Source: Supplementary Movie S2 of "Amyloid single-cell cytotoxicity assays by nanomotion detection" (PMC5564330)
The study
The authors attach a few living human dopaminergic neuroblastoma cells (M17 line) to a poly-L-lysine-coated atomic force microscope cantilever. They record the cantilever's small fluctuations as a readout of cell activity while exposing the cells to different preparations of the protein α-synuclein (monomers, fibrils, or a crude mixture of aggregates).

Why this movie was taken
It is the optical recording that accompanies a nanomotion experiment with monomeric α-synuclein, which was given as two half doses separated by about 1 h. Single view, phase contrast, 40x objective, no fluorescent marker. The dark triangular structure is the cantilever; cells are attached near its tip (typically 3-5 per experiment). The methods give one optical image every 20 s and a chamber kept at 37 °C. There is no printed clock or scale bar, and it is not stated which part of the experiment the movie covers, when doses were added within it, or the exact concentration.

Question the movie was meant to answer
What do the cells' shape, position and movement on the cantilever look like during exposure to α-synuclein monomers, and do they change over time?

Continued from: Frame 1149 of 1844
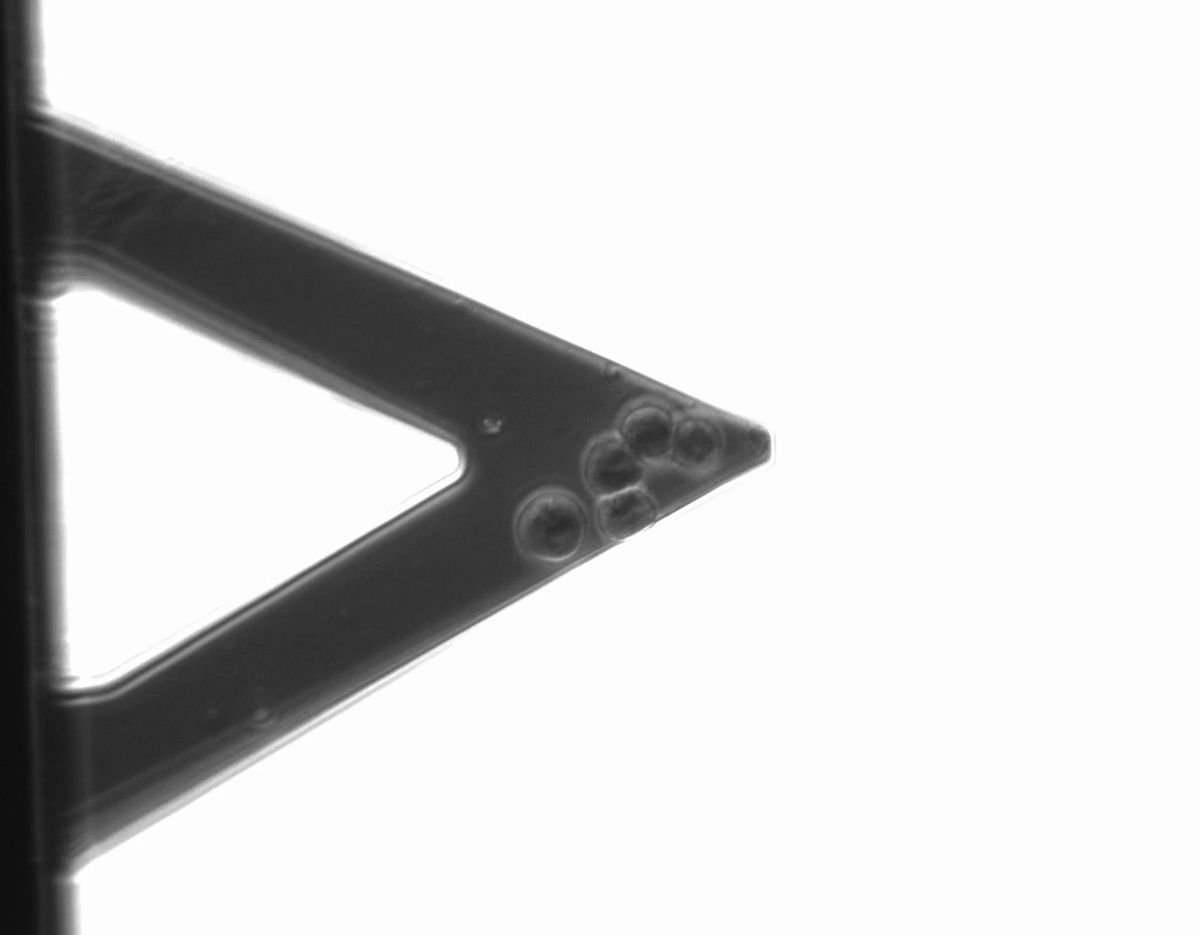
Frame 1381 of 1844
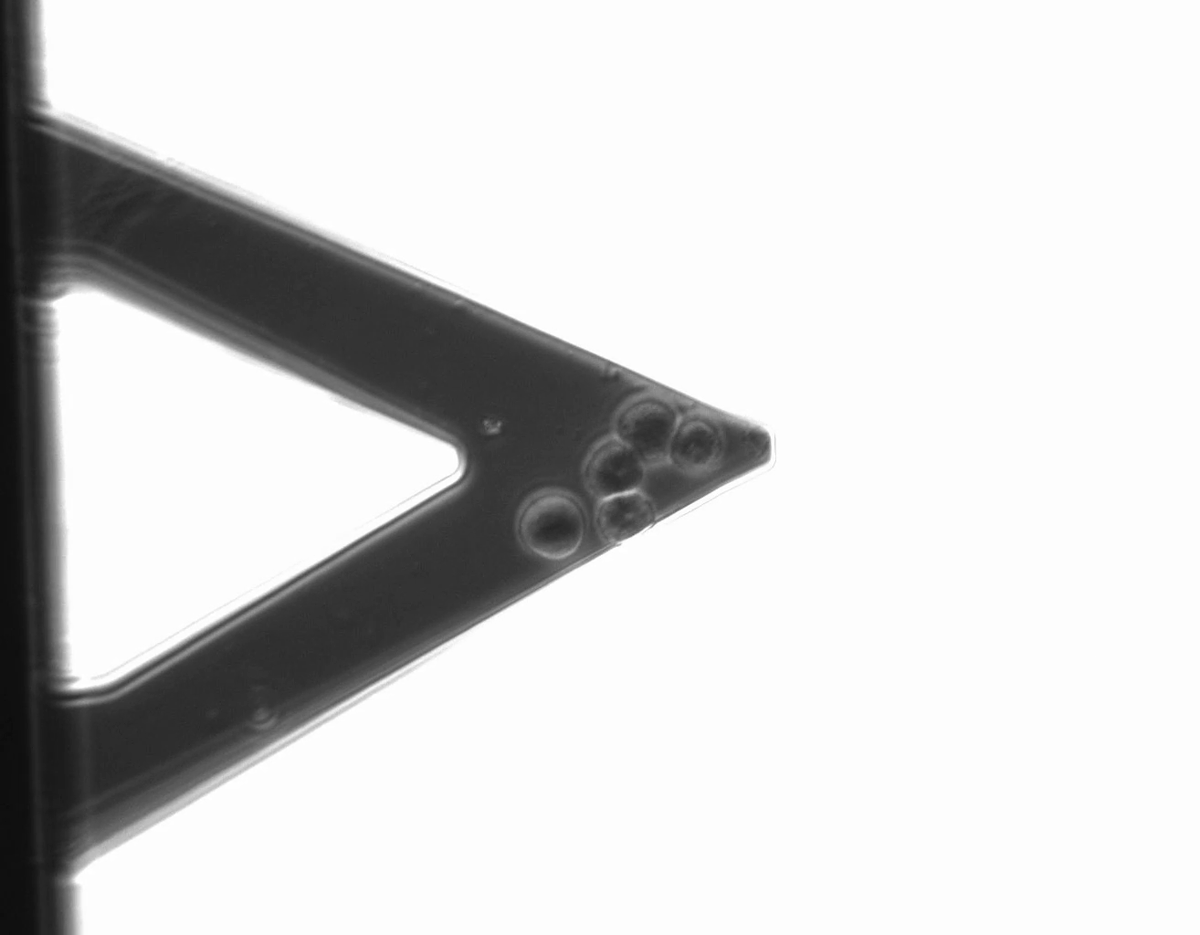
The four grouped cells have settled into a nearly stationary arrangement, while the isolated basal cell becomes the most restless. Over these 232 frames (about 77 min at 20 s per image), the upper cell's outward position is maintained without clear further migration, the flat face between the middle and lower cells persists, and no cell resumes spreading. Their contacts and attachments now roughly balance their contractile tension.

The basal cell, which overlapped the lever's edge early on, finishes creeping inward and now lies within the lever's outline. It rocks back and forth, at one point by several per cent of its diameter within 80 s, while the lever stays still. Few, weak adhesions would let a round cell do this under cortical activity or fluid movement. More surface to grip has not led it to spread, so a shortage of surface is not enough to explain its roundness. Its dark interior gathers into a smoother, elongated mass, and the lower cell becomes more mottled; organelle transport or slow rotation could redistribute this contrast, though slight focus changes may contribute.

I see no detachment, collapse or clear blebbing. Neither stillness nor rocking establishes injury or a monomer effect.

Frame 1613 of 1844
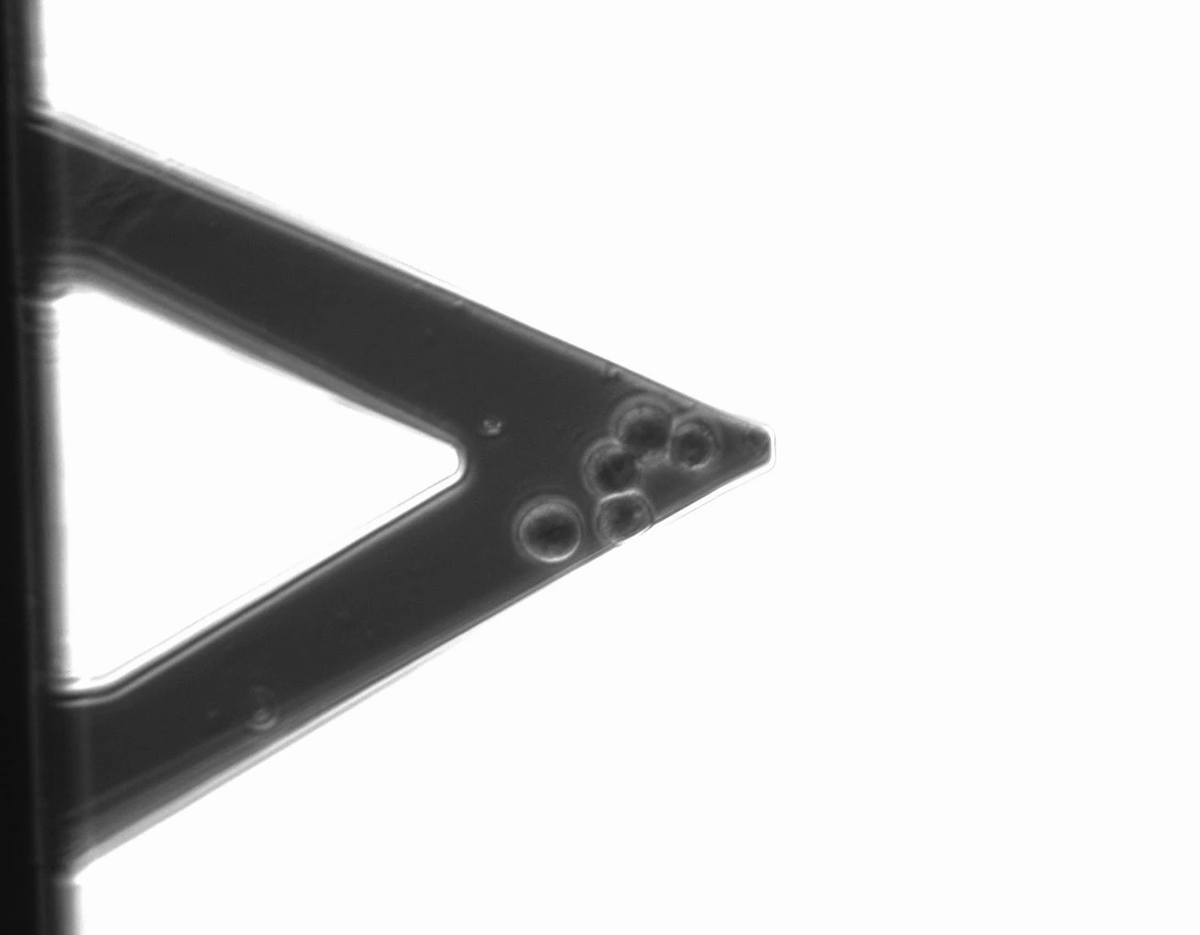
The five cells keep their arrangement, with adhesion and cortical tension still near balance in the group, and only small adjustments at its contacts. Over these 232 frames (about 77 min at 20 s per image), the upper cell keeps its place for most of the interval and then begins to settle slowly away from the lever's opposite edge. The border it shares with the apex cell is straight and sharp; two cortices pressing together with similar tension would flatten such an interface. The straight seam between the middle and lower cells persists with little change. The lower cell keeps a small, bright body in its interior, perhaps a vacuole or a refractile granule.

The basal cell keeps rocking by small amounts between images without lasting progress, and its dark interior changes shape, as loose attachment or organelle movement could produce. Its slight displacement toward the nearby lever edge is about the size of this rocking, so it need not be a directed move. All five remain attached, domed and without clear blebbing. This quiet persistence shows no overt injury, but cannot establish normal metabolism or isolate a monomer effect.

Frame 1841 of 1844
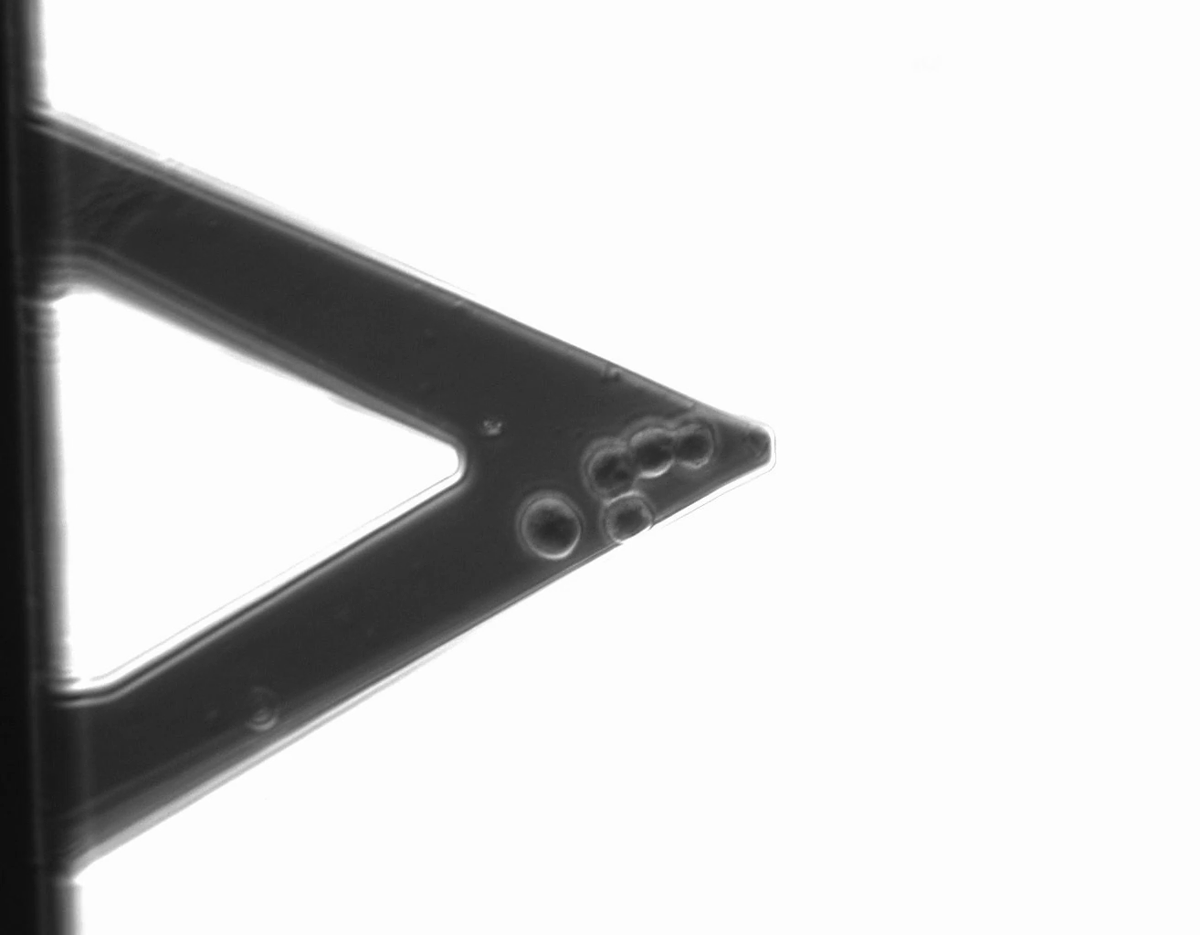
The upper cell breaks the quiet phase, drawing inward from the lever's opposite edge until the middle, upper and apex cells form a nearly straight row. Over these 228 frames (about 76 min at 20 s per image), it moves about a third of its width: a slow creep at first, then as much again or more in the last 20 min, while the lever and the other cells' positions hold nearly still. Its outline also shortens by about a tenth, and its halo brightens. Cortical contraction that peels weak adhesions, while contacts on both sides pull it into line, would fit; overlap with its neighbours, a focus change or some volume loss could add to the apparent shrinkage.

The lower cell domes up, so its bright seam with the middle cell becomes more curved and slightly broader. That seam has been present for hours, and phase contrast cannot say whether it is now a true gap or a steeper contact. The basal cell still rocks in place.

Near the movie's end, all five cells remain attached, without clear blebbing or division. They rearranged repeatedly but never sustained spreading; without confirmed dose times or untreated cells, neither feature can be attributed to monomer.

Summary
Poly-L-lysine holds five M17 neuroblastoma cells near the cantilever tip, where forces from living cells could deflect the lever. Adhesion to the coating and neighbours competes with probable actin-driven protrusion and actomyosin contraction. Times assume 20 s per image, giving about 10 h in all, but a lighting step near frame 425 suggests an interruption of unknown length.

During the first 70 min, three clustered cells compact against the apex cell. The apex cell sends a process to the tip by about 17 min, gives it up, flattens toward the opposite edge by about 43 min, then gathers back by 68 min. Between about 70 and 140 min, the mass resolves into distinct, domed cells, forming a column that then bends. From about 2.5 h to the end, the cells stay rounded and never spread again, while the upper cell moves in and out and contacts change shape. The group nearly pauses between about 6.5 and 8.7 h; the upper cell then shifts inward, fastest in the last 20 min. The basal cell stays round throughout, creeps inward from the lever's edge and increasingly rocks in place. I saw no detachment, division or clear lasting blebbing.

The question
The movie answers the descriptive question clearly, but the effect of monomer only partly at best. Shape changes most early: domed cells (frame 1) become a partly flattened, joined group (frames 73–205), then separate, rounded bodies (frames 337–425). Later changes are mainly slow shifts in position and contact (frames 657–1841). The whole assembly, including the lever's fixed base, jumps at about 68, 137 and 305 min. The first two jumps are about 68 min apart, close to the stated spacing of the two half doses, so they may mark the additions; this is a guess, and the third is unexplained. Even so, the cells had begun to gather back before the first jump. Cells in the paper's Movie S3 swell, lose their halos and collapse late on, and nothing like that happens here. Those in Movie S1 flatten early and some stay spread, so early rounding is not inevitable on such levers; the treatments in both are not known to me. The rounding here could reflect monomer, weak adhesion, handling or confinement. Phase contrast also cannot establish viability, and the nanomotion signal is not shown.

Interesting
1. The clustered and apex cells lose their early spread or irregular shape between about 70 and 140 min and do not recover it, mostly between the first two jumps. This could mean failed adhesion maturation, raised contractility or stress. I am confident of the change, not its cause. Matched untreated recordings with dose times, paxillin imaging and low-dose blebbistatin would separate these.

2. The isolated basal cell stays round while the others remodel, and it becomes loose: shifts of at least 2 pixels (about 3% of its diameter) within 80 s rise from about 2% of intervals before 3.6 h to over 40% after 7.7 h. Cell-cell contact may support attachment, or this cell may simply be less healthy or poorly anchored. The contrast is clear, but rests on one cell. Comparing many isolated and paired cells, with N-cadherin blocking and viability dyes, would test it.

3. The upper cell looks about a tenth shorter near the end as it moves into line, and the basal cell's diameter falls by a similar amount over the last hours. This could be volume loss, including early apoptotic shrinkage, or rounding, overlap and focus; my confidence is low. Three-dimensional volume imaging with annexin V or a caspase reporter would decide, and aligning the nanomotion trace would show whether activity fell.

